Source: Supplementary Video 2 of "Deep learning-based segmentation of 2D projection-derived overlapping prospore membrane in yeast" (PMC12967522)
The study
The authors train a deep learning program, DeMemSeg, to outline individual prospore membranes, which form inside budding yeast during sporulation, in flattened fluorescence images where they can overlap.

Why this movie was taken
It tests the program on a time-lapse not used for training. Wild-type Saccharomyces cerevisiae (SK1 background) in sporulation express the prospore membrane marker mCherry-Spo20(51–91), shown in grey. Each frame is a maximum intensity projection of a Z-stack. Coloured overlays are computer-predicted masks, not fluorescence; each colour is meant to mark one predicted object. Single panel. The related figure covers 0–120 min, but its stated interval (5 min) and frame count (13) disagree, so the movie's frame interval is uncertain. The caption mentions a clock and scale bar, but neither is visible in the frames seen.

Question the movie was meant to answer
How do the predicted masks correspond to the marked membranes over time, and are neighbouring or overlapping membranes given separate masks?

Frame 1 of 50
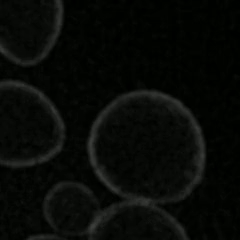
These are diploid budding yeast in sporulation, a starvation response in which one cell packages its four meiotic genomes into spores. From earlier work, secretory vesicles dock on the modified cytoplasmic face of each of the four spindle pole bodies at meiosis II and fuse there into a prospore membrane. Each membrane expands from a small cap into a cup around one nuclear lobe, then closes, cutting off a haploid nucleus with some cytoplasm. The marker, Spo20(51–91) fused to mCherry, is a lipid-binding helix that favours phosphatidic acid, so it labels membranes rich in acidic lipid: the plasma membrane and, once they form, prospore membranes. Up to four arise in one rounded cell, so they can overlap in projection, and the test is whether each gets its own mask.

Here the cells have not visibly begun building prospore membranes. The marker sits in a dim, continuous rim around each cell, as expected for plasma membrane, and the large central cell has no distinct bright spots or arcs inside. It is therefore probably before meiosis II, although nuclei are unlabelled and very small precursors could be missed. No mask is drawn, which fits the absence of a target: the program has not mistaken the plasma membrane for a prospore membrane.

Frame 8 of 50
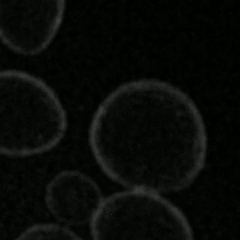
The cells have still not visibly begun building prospore membranes. The marker stays in the plasma membrane at about the same dim level, and no arc or lasting bright spot appears inside any cell. Faint internal flecks, such as one in the small cell early in the interval, do not persist, so they cannot be called precursors. The cells also keep their size and shape, shifting together as a field drifts rather than growing or budding, which fits starved cells committed to sporulation.

Underneath, meiosis is probably continuing unseen, since neither nuclei nor spindles are labelled. The plasma membrane signal shows that the probe was already made and bound, so the lack of internal signal more likely means that little prospore membrane exists yet than that the probe is missing. The program still draws no mask, even where two cells' plasma membranes meet and their signals add up.

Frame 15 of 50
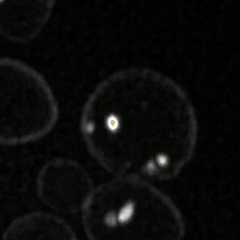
The two central cells have now begun building prospore membranes, so they have probably entered meiosis II. The lower cell starts first, with faint foci that brighten over successive frames. The upper cell follows, and its four foci appear unevenly, ending as two loose pairs. That fits two meiosis II spindles with vesicles fusing at each pole, although the spindles are unlabelled. One focus in the lower cell has lengthened, through membrane growth or two overlapping precursors; only two objects are clear in this cropped cell. A third cell, at the upper left corner of the crop, also gains a focus soon after the lower cell, before drift carries that focus to the crop edge.

As foci brighten, the rims of all three cells dim, the upper cell's by about a third, while the left neighbour without foci keeps its rim. This suggests a limited pool of Spo20(51–91) is being drawn from the plasma membrane to new membrane rich in acidic lipid, and supports the earlier view that the probe was present but lacked its target.

The program draws no clear outlines yet. A tiny tinted patch in the brightest focus could be a first mask or a saturation effect.

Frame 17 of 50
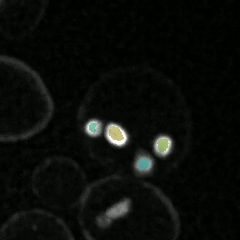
The upper cell is rapidly enlarging all four prospore membranes, probably as vesicles keep fusing at the meiosis II spindle poles. Each spot grows and brightens while the cell's rim fades almost to background. The neighbour without foci keeps its rim, strengthening the case that Spo20(51–91) is moving onto new membrane. The two precursors nearest the lower cell first swing around each other, then separate to about twice their earlier spacing. That could be a meiosis II spindle elongating, though an unlabelled spindle tilting in the flattened view would look similar.

The lower cell's elongated structure lengthens but dims, perhaps because its probe is spread over more membrane, or because of focus or display scaling.

The tinted patch noted earlier now looks like a true first mask, since it persists and expands. Masks go from one to two to four, one per upper-cell precursor, but they cover only the cores, and the lower cell's membranes remain unmasked.

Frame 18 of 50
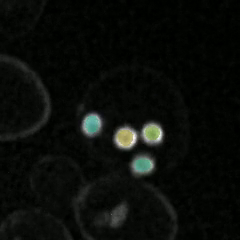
The upper cell keeps its four prospore membranes growing while the sites they are anchored to shift. Within each loose pair the two membranes move farther apart, the left pair by about half and the right pair less. This is what two elongating meiosis II spindles would do, though tilting in the flattened view could also contribute. The inner members of the two pairs end up close together, probably because separate spindles can swing within the same nucleus.

The membranes are now more even in size, and at least two masks look darker at the centre. That could be an early hollow, as caps become cups, but blending with the overlay makes it uncertain.

The lower cell's membranes turn and dim by about two fifths. They had already dipped and partly recovered within the previous interval, so this is probably frame-to-frame focus rather than loss of membrane. The left neighbour's rim does not change, which argues against display scaling or bleaching.

Each mask now fills more of its membrane, and the two nearly touching ones stay separate. The lower cell's dim membranes still lack masks.

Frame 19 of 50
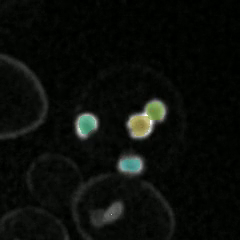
The upper cell is pulling its prospore membranes apart while they expand, most likely as both meiosis II spindles elongate in anaphase. If each membrane is followed to its nearest match, the left pair widens by about half and the right pair nearly doubles. The shift far exceeds the field's drift, and a widening in both pairs makes tilting alone less likely, though identities are uncertain across such a large step. The inner members of the two pairs now touch in projection, perhaps at different depths.

The membranes are also changing shape. The leftmost has a notch on the side facing the cell interior, and the one nearest the lower cell is flattened, as caps or shallow cups seen side-on would be. The darker centre persists in the large inner one, strengthening the hint of a hollow.

The lower cell's two membranes still touch and brighten again by about a third, so the preceding fade was probably focus, not lost membrane. They stay essentially unmasked. The upper cell's touching pair keeps separate masks, although some bright membrane at their junction is left out.

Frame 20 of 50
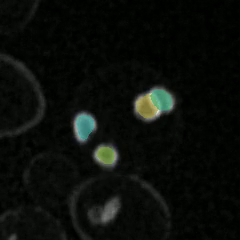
The upper cell is probably finishing anaphase II, with its two meiosis II spindles now lying roughly side by side. The prospore membrane nearest the lower cell swings toward the leftmost one, while the touching two shift to the opposite side and overlap more. Under the earlier pairing, both presumed spindle spans lengthen, by about a fifth and a third. They still lengthen if the touching two are swapped, so the reading survives that uncertainty, although spindle rotation may contribute. The leftmost membrane stretches while keeping its notch, consistent with a cap deepening into a cup.

In the lower cell, the rounder dim membrane shows a darker centre, perhaps a cup seen end-on, yet neither gets a mask. The lower-left cell dims at its rim and shows a bright focus at the crop edge, possibly its own membrane starting, or one drifting into view.

The overlapping two keep separate masks; a blended band suggests the masks share area. Mask colours are reassigned between frames, so they do not track identity.

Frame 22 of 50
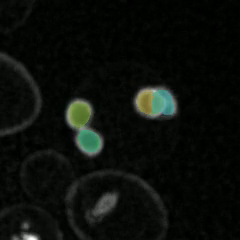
The upper cell has probably almost finished separating its nuclear lobes, while its prospore membranes keep enlarging around them. The distance across the cell between presumed spindle partners grows by less than a tenth over this interval, far less than in the previous step, as expected when anaphase II spindles near full length. The membrane nearest the lower cell swings up to touch the leftmost one, beyond the field's drift. Both become fuller and the notch disappears, perhaps as cups deepen or turn.

The lower-left cell is now clearly starting its own membranes: its single dim focus becomes several very bright spots, too strong an increase for drift into view alone. The lower cell's two dim membranes overlap more and keep a visible rim, so little probe has moved there.

The touching membranes keep separate masks, and the overlapping two share a broader band. The lower cells' membranes remain unmasked.

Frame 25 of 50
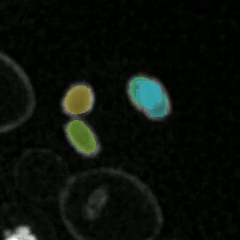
The upper cell has moved from separating its nuclear lobes to lengthening its prospore membranes. The one nearest the lower cell stretches by over a third but widens little, while its partner in the touching pair stays round and grows slightly, perhaps because it is seen end-on. In other work, prospore membranes lengthen as vesicles keep fusing and septins and the leading-edge coat at the cup's mouth shape them. The spans between presumed spindle partners no longer increase, supporting a finished anaphase II. The touching pair separates, leaving a narrow gap.

The lower-left cell's spots merge into one very bright cluster while its rim nearly vanishes, again suggesting probe transfer. The small cell without foci only flickers from frame to frame, so bleaching cannot explain that loss. The lower cell's membranes fall to about half their signal, mostly in one step, and begin to look hollow, while its rim stays the same, so the probe has not simply returned there; spreading over more membrane or a focus change could explain it.

The overlapping two now share most of their projected area. They have kept two masks until now, when a fifth, straight-edged mask appears across both, although only four membranes have been followed. It is probably an error. The lower cells' membranes, even the bright cluster, remain unmasked.

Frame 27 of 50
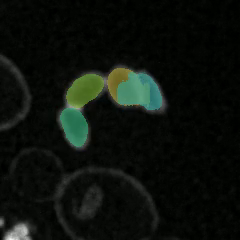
The upper cell keeps lengthening its prospore membranes, and the two pairs now reach toward each other across the cell. The leftmost one, which looked round, stretches by nearly half, its outer end roughly in place while its inner end advances. A cup fixed at the spindle pole body and growing at its mouth would do this, though turning from end-on to side-on would look similar. Its neighbour mainly widens. One of the overlapping two slides inward until the four form an arc with almost no gap. The shortened span between these inner membranes could reflect such growth or a disassembling spindle.

The lower cell's dim structure separates into a hollow loop and a fainter partner, supporting two poorly labelled membranes. The lower-left cell's cluster partly resolves into separate spots.

The extra mask disappears and the overlapping pair is first outlined cleanly by two masks with a shared band. Then a jagged, square-cut patch straddles both. Its tint matches those two masks lying over each other, so each has probably spread onto its neighbour's membrane rather than a new mask being added: the count of four is right but this boundary is wrong. The other cells' membranes remain unmasked.

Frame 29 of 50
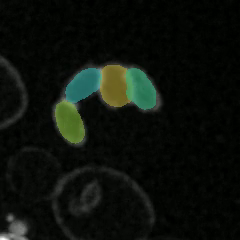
The upper cell's prospore membranes are now growing slowly and packing together. The inner right one lengthens by about a tenth while the others change less, so vesicle delivery is probably adding membrane more slowly here, although turning could also hide growth. That inner membrane also slides across the small gap beyond the field's drift, and the left pair shifts up, so all four now touch in one arc. Growing cups probably push against each other inside a fixed cell outline. Nothing shows whether their mouths have closed.

In the lower cell, one dim membrane opens into a clear hollow loop tapering to a point, with a fainter curved partner alongside, supporting real cups rather than solid clusters. The lower-left cell's bright cluster resolves into about three separate bodies, as growing precursors moving apart would, perhaps with spindle elongation.

The jagged patch shrinks to a strip and then disappears, leaving four smooth masks with a narrow shared band, so it was probably a mask error. The outermost edge and the other cells' membranes remain unmasked.

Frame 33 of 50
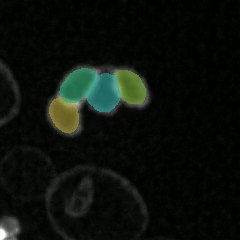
The upper cell has switched from lengthening its prospore membranes to rounding them. The leftmost and rightmost shorten by roughly a sixth while becoming slightly wider, and the two between them grow fuller. Most of this happens in the final steps, nearly together. Four membranes turning end-on at once is less likely than a shared trigger, though tilt could contribute. In other work, prospore membranes round up when their mouths close at the end of meiosis II, after the leading-edge coat is removed. This is the first hint of closure, but neither the mouths nor the coat is visible.

In the lower cell, the dim pair rearranges: the lower membrane now shows a hollow loop, and its partner forms a tapering extension. They are probably still open cups. The lower-left cell's group shows a larger, dimmer rounded body, although drift is carrying it out of view.

A jagged mask edge returns briefly, then clears. Four separate masks remain, sharing narrow bands, but the inner right membrane's outer edge is left out, and the lower cells stay unmasked.

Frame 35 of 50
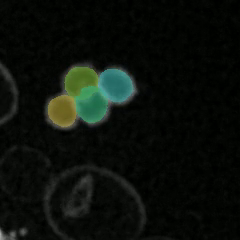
The upper cell has probably closed its prospore membranes, because all four round up together in a single step and stay nearly round in the next. The leftmost shortens and the rightmost broadens, so the elongated cup shapes are lost, which strengthens the earlier hint of closure, although the mouths remain unresolved; rounding is known to correlate with closure (PMC10890087). In the same step the arc folds into a compact cluster: by nearest match, the inner right membrane slips beneath its left neighbour and the rightmost moves inward, far beyond the field's drift. Membranes freed from the spindles would be able to repack like this, but the whole cell turning could contribute. A small persistent point on the rightmost membrane's outer side has no clear identity.

The lower cell's dim membranes keep a tapered, hollow outline, so they show no such rounding. The lower-left cell's larger body shifts abruptly, apparently past the crop edge, where a bright sliver remains beside small bright spots. That is rearrangement inside the cell faster than the drift, and the body need not have broken down.

Four masks follow the new shapes, and the overlapping pair shares a smooth lens. The other cells remain unmasked.

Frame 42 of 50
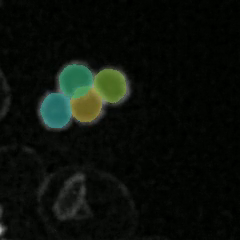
The upper cell has settled into a stable set of four probably closed prospore membranes. They stay round, keep the same neighbours and drift together by nearly the same amount, so the repacking has ended. Roundness lasting this long is hard to explain by four open cups that happen to point end-on, which strengthens the closure reading. The leftmost becomes slightly fuller; the others barely change. In other work, spore wall material is next laid down between the two bilayers of each closed membrane, but nothing here labels it.

The lower cell is still building slowly. Its hollow loop widens and brightens, and its partner opens into a small pointed loop beside it. Meanwhile the cell's rim dims. The left neighbour's rim dims too, so focus or bleaching contributes, but the loop brightens against that trend, suggesting some probe is now moving onto it.

Four separate masks persist, the overlapping pair sharing a steady lens. The program still misses the lower cell's membranes despite their clearer outlines, so it probably fails on dim or irregular examples.

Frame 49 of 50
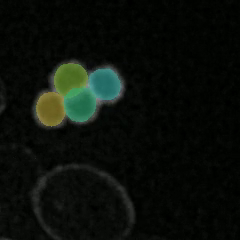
The lower cell is losing its prospore membranes rather than completing them. Early in the interval the tapered loop lies beside two smaller lobes, so at least three membranes were probably present. One step later they give way to a compact bright ring with faint outlines beside it, without a clear loss of signal, so membranes shrinking or turning end-on could both explain that step. The ring then becomes patchy and fades to a barely visible patch by now, while the cell's rim about doubles in brightness. This reverses the earlier transfer: Spo20(51–91) is probably returning to the plasma membrane as its internal target disappears. The neighbours' rims do not brighten, so display scaling alone cannot explain the gain, although focus might contribute. The membranes may have been broken down after assembly failed, or have lost the acidic lipid that holds the probe; the movie cannot separate these. The loop's earlier growth was short-lived.

The upper cell's four membranes stay round and keep their neighbours, strengthening the closure reading. Each keeps its own mask, and the overlapping pair shares a lens throughout. The lower cell's membranes were never clearly outlined, so the masks capture the apparently successful set but miss the apparent failure.

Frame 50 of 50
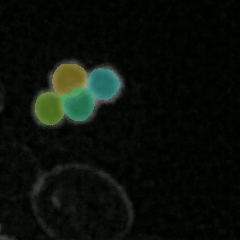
The upper cell's prospore membranes do not visibly change: all four stay round, keep their neighbours and shift only slightly together. This still fits closed membranes around future spores, although the movie never shows their mouths or any spore wall.

In the lower cell, a faint short streak now lies inside the rim, close to where the previous frame held a barely visible patch. A remnant of the internal membrane probably persists near the detection limit, though this may be a new small structure; one frame cannot tell. The rim dims slightly, so the return of Spo20(51–91) to the plasma membrane remains tentative.

The four masks stay separate, with a slightly narrower shared lens. Two swap colours without their membranes trading places, and the uppermost has a flattened edge that cuts off bright membrane. The lower cell's streak remains unmasked.

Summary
Starved diploid yeast package four meiotic genomes by building a prospore membrane at each meiosis II spindle pole, from vesicles that fuse there (known from other work). Times are frame numbers, because the interval is uncertain.

At frames 1–8, Spo20(51–91) marks only the plasma membrane. By frame 15, two central cells and a cropped corner cell have internal foci. The upper cell makes four, which enlarge as its rim fades and separate during frames 15–20, probably in anaphase II. They lengthen into presumed cups by frames 25–29, meet in an arc, then round up around frames 33–35 and pack into a cluster that stays stable to frame 50. Rounding is known to correlate with closure (PMC10890087), but the mouths and any spore wall are not visible.

The lower cell keeps most of its plasma membrane label at first and forms dim, tapered loops. Its rim then falls by about half as the loops brighten during frames 35–42. Three profiles show at frame 43, a compact ring replaces them at frame 44, and the signal then fades to a faint patch or streak at frames 49–50 while the rim recovers. A cell at the lower left edge forms very bright membranes, then largely leaves view.

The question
The movie answers this partly. For the upper cell's bright membranes the correspondence is good: masks appear as its precursors form, reach one per membrane by frame 17, and follow their growth, elongation and rounding. Touching or overlapping membranes keep separate masks in nearly every frame, sharing area where they overlap. In the companion SAM 2 video of the same cell, the overlapping pair shares one mask around frames 20–26 and the whole arc often shares one around frames 29–32, so the separation is not trivial. The masks leave out some outer membrane. At frame 25 a fifth mask, probably an error, covers the overlapping pair, and at frame 27 the two correct masks spread raggedly onto each other. Mask colours switch, so they do not track identity. The program misses the lower cell's dim membranes, even the clear loop at frame 33, and the bright cluster at the crop edge. With no ground truth shown, accuracy cannot be measured.

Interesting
First, the upper cell's rim falls close to background by frame 18 as its prospore membranes brighten, while a neighbour without them keeps its rim until about frame 39. A limited probe pool probably moves to new acidic membrane. I am fairly confident, since bleaching would have dimmed both. Summing intensity through each Z-stack, or photoconverting the plasma membrane pool, would test this.

Second, the lower cell's rim dims while its loops brighten and recovers as they fade, the same exchange run forward and then backward. This could be failed assembly, or loss of the phosphatidic acid that recruits the probe. I am moderately sure the labelled structure is lost, but not why; the compact ring alone could be membranes turning end-on. Imaging a prospore membrane protein alongside this probe, with nuclear and spindle pole markers, would separate the two causes.

Third, the upper cell's four membranes round up and repack almost together, suggesting one cell-wide trigger for closure. I am moderately confident, since cell turning could contribute to the repacking. Imaging a leading-edge coat protein such as Don1, and repeatedly bleaching a cytosolic protein outside the membranes to see whether the inside stays protected, would test it.

